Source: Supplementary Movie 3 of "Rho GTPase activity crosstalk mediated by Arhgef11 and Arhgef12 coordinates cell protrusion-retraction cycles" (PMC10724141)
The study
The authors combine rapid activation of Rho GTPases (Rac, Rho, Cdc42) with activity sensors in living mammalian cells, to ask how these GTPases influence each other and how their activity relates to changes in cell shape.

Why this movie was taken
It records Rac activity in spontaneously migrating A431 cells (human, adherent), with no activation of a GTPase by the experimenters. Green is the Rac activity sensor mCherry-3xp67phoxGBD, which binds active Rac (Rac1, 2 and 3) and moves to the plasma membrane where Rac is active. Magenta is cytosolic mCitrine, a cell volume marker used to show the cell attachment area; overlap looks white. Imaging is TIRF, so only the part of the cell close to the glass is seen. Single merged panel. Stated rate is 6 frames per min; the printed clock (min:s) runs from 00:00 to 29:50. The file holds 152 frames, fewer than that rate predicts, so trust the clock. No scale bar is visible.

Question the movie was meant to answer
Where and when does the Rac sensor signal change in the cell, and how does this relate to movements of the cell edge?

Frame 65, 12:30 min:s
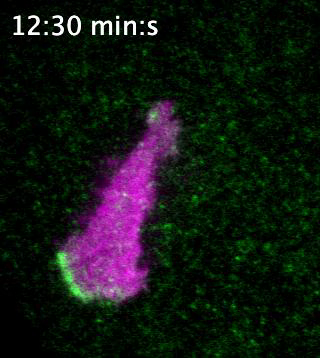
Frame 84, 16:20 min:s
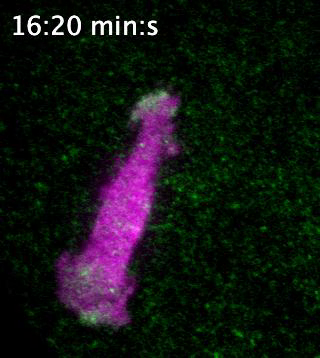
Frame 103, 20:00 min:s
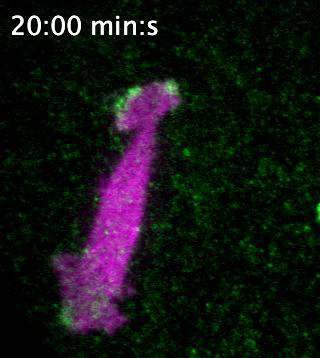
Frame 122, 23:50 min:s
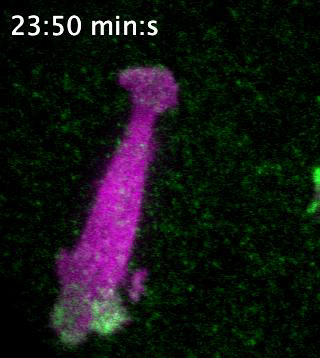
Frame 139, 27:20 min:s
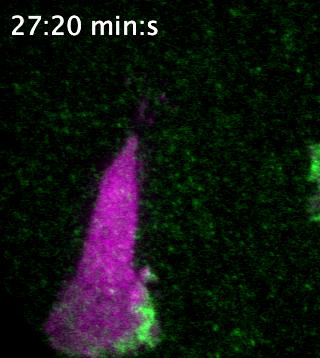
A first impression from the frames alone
Shifting ventral Rac patterns come before the lobe front restarts. From 15:50 the lobe becomes mottled with sensor that changes place: diffuse at 16:20, a band near the body at 19:30 and 21:00, patches at 22:50, an intense area in the inner corner at 23:40-23:50. By 24:40 the signal lines the margin and by 25:30 forms a strong protruding wedge. For several minutes this happened while the lobe end was still. Inference: propagating or repeatedly firing ventral Rac activity of the kind known as excitable actin/signalling waves in other cells, which makes a front only when it reaches the margin. That would turn the 'interior' and 'edge' signals into one system. Alternative: uneven thin membrane, since mCitrine is dim in the lobe and membrane-to-volume ratio is high.

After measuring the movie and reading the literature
Rac patch inside cell spreads to edge
In one episode in each of two crawling A431 cells, the signal for active Rac lit up under the cell several micrometres from the edge, spread, and reached the edge around the time the edge advanced there, but such inner patches did not in general predict where the edge would advance.

Two limits come first. Interior Rac signal did not significantly predict edge advance: local area grew after 11 of 18 scorable robust interior events in the two Rac movies, not significantly more than at matched interior points. And without a membrane or actin marker, mechanism cannot be tested here.

What is seen is narrower. Until 23:00 the inner corner of the lower lobe had retracted and paused. Between 23:00 and 24:00 a sensor patch appeared under the attached cell, mostly 3-4 um inside the margin (assuming 0.26 um/px), and grew about tenfold in area. At its centre the sensor rose from 65 to 188 while mCitrine at the same pixels went only from 105 to 110. The centre then dimmed while its surroundings brightened, and the remaining signal became a rim and a wedge that moved out with the corner. The patch at 23:50 and the wedge at 25:30 are therefore one continuous structure, which passes the first reader's refutation test.

Parts of the description fail. The lobe was not still: its left tip crept outward and its area rose 63% between 15:00 and 22:50. At the inner corner the first edge movement came in the same frame interval as the patch, so only the larger later advance follows it, and local area was already growing. The same site had brightened and faded once before without a strong front. The earlier mottling includes some real transient patches, but no directed travel was found.

Movie 4, the only other Rac movie, has one clear case: a spot at least 18 px from the edge brightens within one frame, spreads over thousands of pixels in under a minute and reaches the margin, with constant mCitrine at its origin. Its net local edge gain was small, and a second patch was followed by net loss. In Movie 3 an isolated spot near 5:30 fades where it formed.

The best account is wave-like local Rac activity that sometimes joins the margin. Excitability and causation are inferences; a lamellipodium refilling a notch, or membrane approaching the glass, remains possible, especially in Movie 3, where mCitrine around the patch also rose.

The paper measured about 3 um inside the border, and I found no report of interior patches in it. Ventral rosettes with Rac1 and WAVE that expand and often merge with the edge are known, as are spontaneous ventral actin waves of similar speed. What remains new is a live active-Rac view in two unstimulated A431 cells. The decisive test is many cells with sensor, membrane marker and F-actin, scoring every interior patch.

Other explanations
(a) Membrane approaching the glass, or folded/doubled membrane, raising sensor without more active Rac: about 18%. For: no membrane marker; ring mCitrine rose with the sensor in Movie 3; lobe is dim in mCitrine. Against: mCitrine near-flat at the firing site in both movies; the first reader's static thin-membrane version cannot expand and hollow.
(b) A new lamellipodium sliding under, or refilling the notch beside, the lobe rather than a wave on attached membrane: about 18%. For: patch sits by a notch, edge moves in the same frame interval, area already growing; early patches f19-25 sit in a gap being refilled. Against: Movie 4 patch starts at least 18 px inside a filled footprint.
(c) Noise, bleaching, display scaling: under 5% for f118-130 (hundreds of px, many frames, no repeated frames), but plausible for much of the mottling in f82-117 (unfiltered detector: 52 mostly one-frame tracks).

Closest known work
Nearest: PMC4370635 (opened, passages). MDA-MB-231 cells with hyperactive ARF6 form ventral cortactin/WAVE/Rac1 rosettes that expand as waves, disassemble in minutes and, near the edge, 'often merged with the peripheral plasma membrane'; the authors hypothesise a role in lamellipodium formation. Same: ventral start, expansion, merging with the margin, carcinoma cells, TIRF. Left as new: a live active-Rac sensor and no experimental stimulus, in 2 A431 cells.
PMC3206032 (opened, passages): spontaneous ventral F-actin waves in U2OS, independent of the cell edge, 1.61 +/- 1.06 um/min (here about 2 um/min in Movie 3, calculated from area). Differs: actin/integrin read-out.
PMC7380942 (opened, passages): Rac1/RhoA waves from leading edge toward the rear; Rac in fixed cells. Differs: direction and read-out.
PMC10933043, PMC10332813: only search openings seen; reviews of Ras excitability and actin waves.

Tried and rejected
Band-pass persistence did not separate lobe from trunk. Unfiltered interior-blob detector was swamped by one-frame noise, mean edge gain -98 px against -133 px for controls (printout cut off during Movie 4). Robust version: 10 sensor tracks each in Movies 3 and 4, 0 in mCitrine; but also 8, 16 and 4 sensor tracks in Movies 5-7 and 2 mCitrine tracks in Movie 6, so not Rac-specific; its linking can merge neighbouring events. Edge gain was not significantly above control in either Rac movie; positive in 1 of 7 for Rho; Movie 7 (Arhgef12) gave P 0.009 from only 4 tracks among five tests, not pursued. The kymograph part of a check and a check failed and were rerun as a check. Movies 1 and 2 (Neuro-2a, dimerizer) not opened. No optical flow was run.

